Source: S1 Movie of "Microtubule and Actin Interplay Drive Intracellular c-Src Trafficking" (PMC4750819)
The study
The authors use live confocal imaging and biochemistry in cultured cells to ask how the tyrosine kinase c-Src, carried on endosomal vesicles, is positioned inside cells, and what parts the microtubule and actin cytoskeletons play.

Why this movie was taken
It is part of the basic description of c-Src vesicles in cells for which no drug treatment is stated. A7r5 cells (rat aortic vascular smooth muscle line), plated on fibronectin and kept at 37°C, express GFP-Src (green, marks c-Src, including on vesicles) and 3x-mCherry-EMTB (red, labels microtubules). Single panel, a cropped region of a cell; single confocal plane, spinning-disk, 100x oil lens. One frame every 5 s for 5 min; the printed clock (min:s) runs from 00:00 to 05:00. White and yellow arrows were added by the authors to point out vesicles of interest. No scale bar is visible in the frames shown.

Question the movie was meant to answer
How do c-Src vesicles behave over time, and what relation, if any, do they have to microtubules?

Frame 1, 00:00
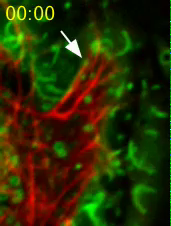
A vascular smooth muscle cell holds c-Src both in membrane at its margin and on vesicles inside. c-Src is a tyrosine kinase that phosphorylates adhesion and cytoskeletal proteins, and it binds membranes through a myristoyl anchor and basic residues. The anchor is not permanent: Src can dissociate and exchange between membranes, and transport from recycling endosomes restores it to the cell surface in other cells (PMC5524651), so the movement of its carriers helps decide where it can signal. In other cells, kinesins carry endosomes outward along microtubules and dynein carries them inward, while actin can push, tether or trap them. This movie asks whether c-Src vesicles travel, and whether they do so on microtubules.

At the start, GFP-Src sits in two kinds of structure. Rounded vesicles of varied size, one pair touching, lie among the EMTB-labelled microtubules. Curved bands and crescents dominate the microtubule-poor margin and the pocket between bundles; these are probably ruffles or folds of plasma membrane, perhaps actin-rich, though actin is unlabelled. Microtubules run as thick bundles that fan into a peripheral projection, a ready-made track between interior and edge. The arrowed vesicle lies against the outermost bundle near its distal end, and others sit beside or between bundles. Overlap in one still plane cannot distinguish attachment from crowding; sustained movement along the bundle would be much stronger evidence.

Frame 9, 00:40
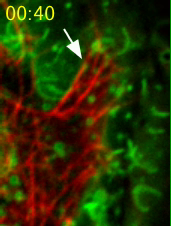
The arrowed c-Src vesicle stays with its microtubule bundle but barely travels, so the carrier is probably tethered or stalled rather than making a run. Over 40 s it creeps about half its own width toward the cell interior, always along the outermost bundle. In other cells most endosome movements are short, but long inward translocations average up to 1–2 µm/s (PMC4071412), so a sustained run would have taken it much farther. Opposing kinesin and dynein pulls, or an actin anchor, could hold it; neither is visible here.

A smaller Src vesicle just ahead of it, at the inner side of the same bundle, behaves differently: it moves inward by about two of its own diameters in the first 15 s, then pauses and fades almost from view by 00:40. One carrier can therefore advance along this route while its neighbour is held, which points to differences in engaged motors or tethers rather than a blocked path. Below the fan, the lower of two vesicles shifts about a diameter toward the projection, mostly early on; the upper one edges the same way by less than half a diameter, then turns back inward at the end. The bright small vesicle deeper in the cell holds its place, then is missing at 00:40, and may simply have left the confocal plane. The bundles rearrange only slightly, and most curved Src-rich membranes persist.

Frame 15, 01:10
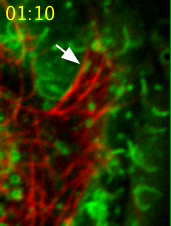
The arrowed c-Src vesicle stays parked on the outermost bundle, creeping inward by only a fraction of its width, and a second carrier now seems to join it. A small GFP-Src spot, faint near the fan tip from about 00:55, brightens beside the same bundle about two diameters distal to it at 01:05; by 01:10 a single elongated body occupies the place. The newcomer probably closed the gap in about 5 s, faster than the arrowed vesicle's creep, but whether the two are docked, fusing or merely overlapping cannot be resolved.

Meanwhile the small Src vesicle that had paused and faded by 00:40 probably resumes its journey: a spot brightens in the same place at 00:45, crosses to the neighbouring bundle by 00:55 and advances along it until 01:00, between one and two of its diameters in 15 s. A fainter spot nearer the convergence at 01:05 may be the same carrier, and it is gone by 01:10. A change of track between bundles would explain this path, though the faint stage leaves its identity uncertain. The upper vesicle below the fan also moves about one diameter inward, fastest in the first 15 s, toward its nearly stationary neighbour. Neighbouring vesicles thus move independently, which argues against bulk drift and favours local forces such as brief dynein-driven runs, with motors not visible here. The bundles bend only slightly, so they offer a stable track.

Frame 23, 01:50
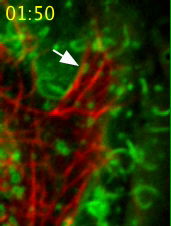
A small c-Src vesicle makes the clearest microtubule-associated run so far. It had been parked beside the neighbouring bundle, nearer the projection; between 01:20 and 01:50 it travels inward in successive positions by about five of its own diameters, pausing at 01:35 to 01:40 and covering nearly two diameters in the last 5 s toward the place where the bundles converge. A directed, stop-and-go path along a bundle suits dynein pulling toward the cell interior, although neither the motor nor microtubule polarity is labelled.

The arrowed carrier on the outermost bundle does the opposite: it stays held, drifting inward by less than its own width in 40 s. It remains somewhat elongated, and two unequal centres show within it at 01:25 and again at 01:45, so the partner that arrived at 01:10 has probably docked beside it rather than fused. The same microtubule array therefore serves a running carrier and a stalled one at once. The two vesicles below the fan stay nearly still, so the earlier inward step was a brief episode between pauses.

Src-rich membranes remodel too. A crescent beside the fan tip curls into an open loop, and curved bands at the margin bow and round up around dark interiors. These are probably ruffles or folds closing, perhaps actin-driven and macropinocytic, although no internalization is seen.

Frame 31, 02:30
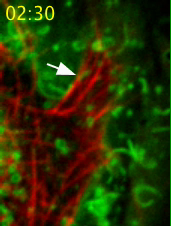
The arrowed c-Src carrier now resolves into two bodies, so the partner that reached it at 01:10 probably docked without completely fusing. From about 02:00 to 02:25 one body leads along the outermost microtubule bundle while the other sits in the gap on the side facing the neighbouring bundle, their centres about one and a half diameters apart at the widest. Both move inward by about their own width in 35 s, so they travel as a pair, perhaps joined by a membrane link or a shared tether. By 02:30 they form one drawn-out body lying obliquely across the gap, which fits a bridge between them; repeated joining and partial separation of one deformable endosome is also possible. The speed remains far below a typical motor run. The vesicle that ran inward until 01:50 is gone from 01:55, having left the plane or become hidden in the dense convergence. The upper of the two vesicles below the fan shifts slightly inward while its partner stays put.

The microtubule strand linking the converging bundles toward these two vesicles fades, through bending, depolymerization or loss of focus, yet both remain, so that strand was probably not their sole anchor. The crescent at the fan tip becomes more compact and rounded, and the larger marginal loop draws its free ends closer together, so both folds progress toward closure in this plane.

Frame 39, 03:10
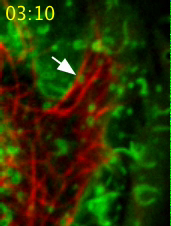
The two docked c-Src bodies draw back into one carrier, which keeps its slow inward creep along the inner face of the outermost microtubule bundle, gaining less than its own width in 40 s. From 02:35 a bright front trails a thin tail toward the projection; the body lengthens briefly near 02:50, and by 03:05 to 03:10 it is compact and round. This fits fusion of the pair, or one deformable endosome being pulled and relaxing, perhaps by opposing motors; close overlap of two vesicles remains possible. The tail thins during the last frames, and at 03:10 a faint Src spot lies just distal to the carrier, apart from it. It may be a fragment shed from the tail as the front moved on, though a dim vesicle entering the plane would look the same.

The upper vesicle below the fan shifts sideways by less than half its diameter between 02:35 and 02:50, then pauses, with no clear direction along the bundles; its partner is still. Deeper in the cell, the touching Src vesicles reshape into an open hook by 03:10, perhaps by rotation or membrane remodelling. Thinner microtubules there rearrange, while the arrowed vesicle's bundle persists. The evidence for sustained association of this carrier grows, but it makes no fast run.

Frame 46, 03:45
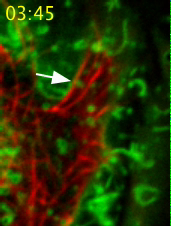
The arrowed c-Src carrier is still engaged with the microtubules without making a run: it creeps inward by less than its own width in 35 s, mostly in the first 20 s. The faint spot distal to it at 03:10 stays where it was, so the gap between them widens as the carrier moves on, as expected if it was left behind. From about 03:30 the carrier's shape changes, becoming dimmer and drawn out across the gap toward the neighbouring bundle rather than along its own. It may be touching both bundles, and being pulled by motors on two tracks could explain such slow progress, though tilting or partial loss of focus would look similar. The two vesicles below the fan stay put.

Src-rich membranes change more. The hook deeper in the cell rounds up again, so its opening at 03:10 was temporary. At the margin, a curved band lengthens into an arch reaching the place of a nearby Src spot, perhaps by joining it, and the larger open loop, its ends already drawn close, is now a nearly complete ring. This suits a ruffle or cup closing, perhaps actin-driven, but uptake is not shown.

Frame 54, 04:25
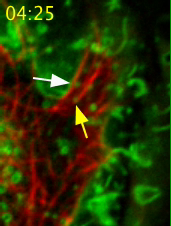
The arrowed c-Src carrier now divides, or releases a vesicle that had been docked to it, and the released part moves inward on the neighbouring microtubule bundle. The stretched body still spans the gap at 03:50; by 04:00 to 04:05 a second spot is distinguishable at the neighbouring bundle, and at 04:10 the two are clearly apart. The new vesicle advances more than its own diameter in that 5 s step, then slows, while the other part barely moves from the outermost bundle. This supports the idea of contact with two tracks, where opposing motor pulls, perhaps including dynein, could have split a tubulated endosome. Because two bodies were already resolved here between 02:00 and 02:25, the pair may instead have stayed docked and now come apart for good, each on its own track.

The inner part of the neighbouring bundle fades around 04:10, leaving the new vesicle near its visible end; lost track might explain the slowdown, though bending out of focus is equally possible. Of the two vesicles below the fan, the lower flattens while the upper stays round.

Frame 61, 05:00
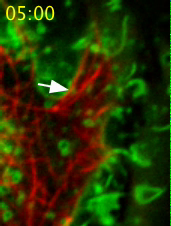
Both carriers from the split keep heading inward along microtubules, in short steps separated by pauses. The one on the outermost bundle shifts by about its own diameter or slightly more between 04:25 and 04:30, then stays almost in place. At 5 s sampling, that jump could hide a brief, probably dynein-driven run. Its sister creeps along the neighbouring bundle until 04:45 and is no longer distinguishable by 04:50. As the inner part of that bundle becomes continuous again from about 04:40, the sister may have run off along the restored track, left focus or been masked by the bright EMTB signal. The bundle's recovery favours bending, though rapid regrowth is possible. The two bundles also draw together near their base until they can no longer be resolved there at 05:00, so the gap the carrier once bridged is closing.

The upper vesicle below the fan moves inward by somewhat less than a diameter and dims, probably leaving focus as it nears its partner. Deeper in the cell, the hook-forming Src structure now shows a clearer ring.

Over five minutes, most c-Src vesicles linger beside microtubules and advance intermittently, while small ones made longer inward runs earlier. This supports association and track use, but only disrupting microtubules or actin could show dependence.

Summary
C-Src is anchored to membranes, so the movement of its carriers helps determine where it can signal. In this smooth muscle cell, GFP-Src marks vesicles among the EMTB-labelled microtubules and curved, probably ruffle-like membranes at the margin. The arrowed carrier stays beside the outermost bundle and moves inward by four to five of its own diameters in five minutes, in creeps, pauses and occasional short steps. A spot joins it at 01:05 to 01:10; two bodies are resolved from 02:00 to 02:25, then draw into one that is compact by 03:10. From about 03:30 it stretches toward the neighbouring bundle, and it separates into two by 04:10. One part continues inward along the outermost bundle; the other follows the neighbouring bundle and is lost from view by 04:50. Smaller vesicles run farther at a time: one moves about two diameters inward at 00:00 to 00:15 and probably resumes at 00:45 to 01:00, and another covers about five diameters beside the neighbouring bundle between 01:20 and 01:50. Two vesicles below the fan close from about four diameters apart to one and a half, in episodes. Motors that engage intermittently, opposing motors or tethers would explain this stop-and-go behaviour, but none is labelled. Marginal Src-rich membranes bend and close meanwhile, most clearly one loop that forms a ring.

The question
The movie answers partly. c-Src vesicles persist for minutes, move intermittently, change shape, and can join and separate. The arrowed carrier's path follows the outermost bundle from 00:00 to 05:00, and the inward run at 01:20 to 01:50 follows the neighbouring one; such directed co-movement is better evidence of association than overlap in one frame. The frames from 03:30 to 04:30 add apparent contact with two bundles, then separation onto each. Some vesicles barely move, and several lie between resolved bundles, so association need not mean continuous transport. One confocal plane, 5 s sampling and dense microtubules leave attachment unproven. Unlabelled actin could also hold or move the vesicles, and without cytoskeletal disruption, dependence on microtubules is untested.

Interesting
1. The arrowed carrier is two bodies at 02:00 to 02:25, one by 03:10, and two again by 04:10 after stretching between two bundles. Motors on different tracks might help divide a Src endosome, or two docked vesicles may have come apart. I am fairly sure of both separations and unsure of their mechanism. Faster volumetric imaging with a second endosomal marker, plus acute dynein or kinesin inhibition, would test it.

2. A marginal Src-rich loop is a crescent at 00:00, still open at 01:10, nearly closed at 03:45 and a tapered ring at 05:00. It could be a macropinocytic cup or a folding ruffle. The closure in this plane is clear; uptake is not shown. Fluorescent dextran with an actin label, then Arp2/3 inhibition, would distinguish these.

3. A bright Src body remains near the distal ends of the fan's microtubules throughout, while the arrowed carrier moves away. It may be a tethered endosome or Src at an adhesion. Its persistence is fairly certain, its identity unknown. Paxillin and endosomal markers, with photobleaching of the Src, would help identify it.

